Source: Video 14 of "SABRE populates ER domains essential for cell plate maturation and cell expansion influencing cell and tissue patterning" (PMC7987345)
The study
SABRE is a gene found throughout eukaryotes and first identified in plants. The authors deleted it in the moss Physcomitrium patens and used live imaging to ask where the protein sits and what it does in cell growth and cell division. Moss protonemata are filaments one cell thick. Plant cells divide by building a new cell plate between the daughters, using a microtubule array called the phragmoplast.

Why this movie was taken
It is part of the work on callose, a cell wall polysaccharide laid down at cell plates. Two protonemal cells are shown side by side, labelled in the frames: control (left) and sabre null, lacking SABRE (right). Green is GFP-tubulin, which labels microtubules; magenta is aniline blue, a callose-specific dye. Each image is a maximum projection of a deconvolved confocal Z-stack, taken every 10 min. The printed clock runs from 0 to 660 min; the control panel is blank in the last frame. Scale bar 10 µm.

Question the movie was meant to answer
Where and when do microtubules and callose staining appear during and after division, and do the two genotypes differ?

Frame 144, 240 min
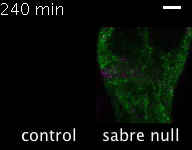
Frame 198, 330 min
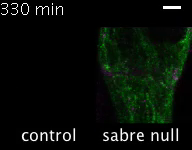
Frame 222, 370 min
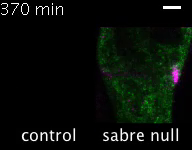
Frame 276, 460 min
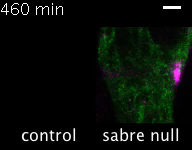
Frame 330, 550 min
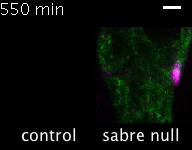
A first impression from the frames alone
A second, larger callose plug appears abruptly about 5.5 h into the recording, with no phragmoplast present. Seen: the opposite wall has only a faint spot up to 320 min. A granular patch appears at 330 min, is dense by 350-370 min, and nearly stops enlarging by about 400 min. It becomes far brighter than the first deposit ever was. No paired microtubule array precedes or accompanies it. Known: cell-plate callose normally forms around phragmoplast disassembly, as in this control, while wound callose can form in minutes without one. Inference: a delayed, locally triggered burst of callose synthesis, either repairing a failed or weak plate attachment or responding to wall stress. The steep start and confined footprint suggest a switch rather than slow completion of the plate.

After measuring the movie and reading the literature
Late callose plug on the opposite wall
In one moss cell lacking SABRE whose division failed, a bright patch of callose dye appears on the opposite side wall about five and a half hours into filming, and the source paper already describes this event.

What cannot be tested comes first. This is one plug in one sabre null cell (1 of 1). None of the three other movies opened combines callose dye with a failed division, and the control here ends at 60 min, so repetition, control absence and cause are all untested.

When a moss filament cell divides, callose normally stains the new plate soon after the phragmoplast has gone. In this cell the first callose is a patch on the left wall among stalled microtubules. The second, larger patch on the right wall is real. Signal there is flat for 300 min, leaves the noise at 320 min, is half-risen at 348 min and levels off near 400 min at about five times the first deposit's peak on the display scale. It lies at the level of the division boundary but is stretched along the side wall, roughly 8 by 3.5 um. There is no splice or drift at onset, although the core is clipped, so its true height is unknown.

Three parts of the description need changing. Microtubules did visit this wall, at 0-20 and 70-120 min. The plug is temporary: its area halves between 530 and 660 min. And its rise, 43-56 min, is slower than the 11-20 min at two ordinary junctions of a sabre null cell in Video 13, so it does not suggest a switch. I considered whether the earlier microtubules mark the plug site. The added test went mostly against it: they were centred 4-7 um below the plug and, apart from 110-120 min, its footprint was not enriched.

The best account, inferred, is a reactive callose deposit beside a failed division. The authors report dark material in this cell and large callose chunks in 53% of 15 such cells. Moss sphingolipid mutants with incomplete divisions also carry wall-attached deposits likened to papillae. Rivals remain. The paper argues that aniline blue reaches only exposed callose, so older callose could become visible late. Brown material grows over a similar span in Figure 3D and might autofluoresce under 405 nm light, though the plug's fading argues against this. Photodamage is untested. The movie cannot separate synthesis from access and shows no breach.

The event is already published. The text says callose 'disappeared and reaccumulated on the other side of the cell' and Figure 8G prints the plug at 420 min. The Discussion calls such aggregates 'not static'. Timing, shape and late decline in one cell are all that these pixels add, so I score it low.

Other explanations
(a) Dye access, about 18%: the paper argues that aniline blue reaches callose only when open to the outside, so older callose might become stainable late. For: microtubules earlier on this wall. Against: wall-parallel shape, and a 25 min lag between centre and upper end. Untested. 
(b) Delayed plate completion at the last edge, about 8%. For: correct level. Against: about 200 min after the last microtubule mass, that mass 4-7 um off the plug centre, no phragmoplast, far brighter than the plate. 
(c) Autofluorescence of dark material under 405 nm, about 8%. For: the cell is reported to have dark material, and in Figure 3D brown material grows over 200-680 min, a similar span. Against: the plug fades from 530 min while brown material in Video 5 persists beyond 2,000 min. No unstained cell is available to test it. 
(d) Photodamage from repeated laser exposure, about 6%: a possible trigger; does not alone explain placement at the division plane. Untested. 
(e) Drift, splice or compression: excluded as the cause; only peak height is clipped. 
(f) Movement of the same callose from left to right: no travelling signal seen, and the first deposit is about 5x too small on the display scale.

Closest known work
PMC7987345 (opened; the source) is the nearest: same cell, same event, stated and pictured. Left as new: only timing, shape and late decline in this one cell. 
PMC12619088 (opened in part): P. patens sphingolipid mutants with incomplete divisions and wall-attached aggregates that likely include callose, compared there with papillae; it cites Gomann et al. 2021 (not opened) for callose around protonemal cross walls. Same: moss division defects and callose masses by walls. Differs: other genes, mainly phyllids in the passages read, no time course. 
PMC7957820 (opened, passages): review of papillary and wound callose; supports the class only. 
PMC4009422 (not opened; abstract opening seen): papillae form between membrane and wall.

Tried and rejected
Switch-like start: not supported, 43-56 min against 11-20 min at 2 junctions in 1 cell of Video 13; imaging differs between the movies. Prior microtubules as a predictor of the plug site: weakened by a check. The same-wall box above the plug was discarded as a control because the plug grows into it. Plateau height was rejected as a true maximum because of clipping. A Video 13 wall spot near one junction is present from the first frame and does not become a plug, so it is not counted as a repeat.

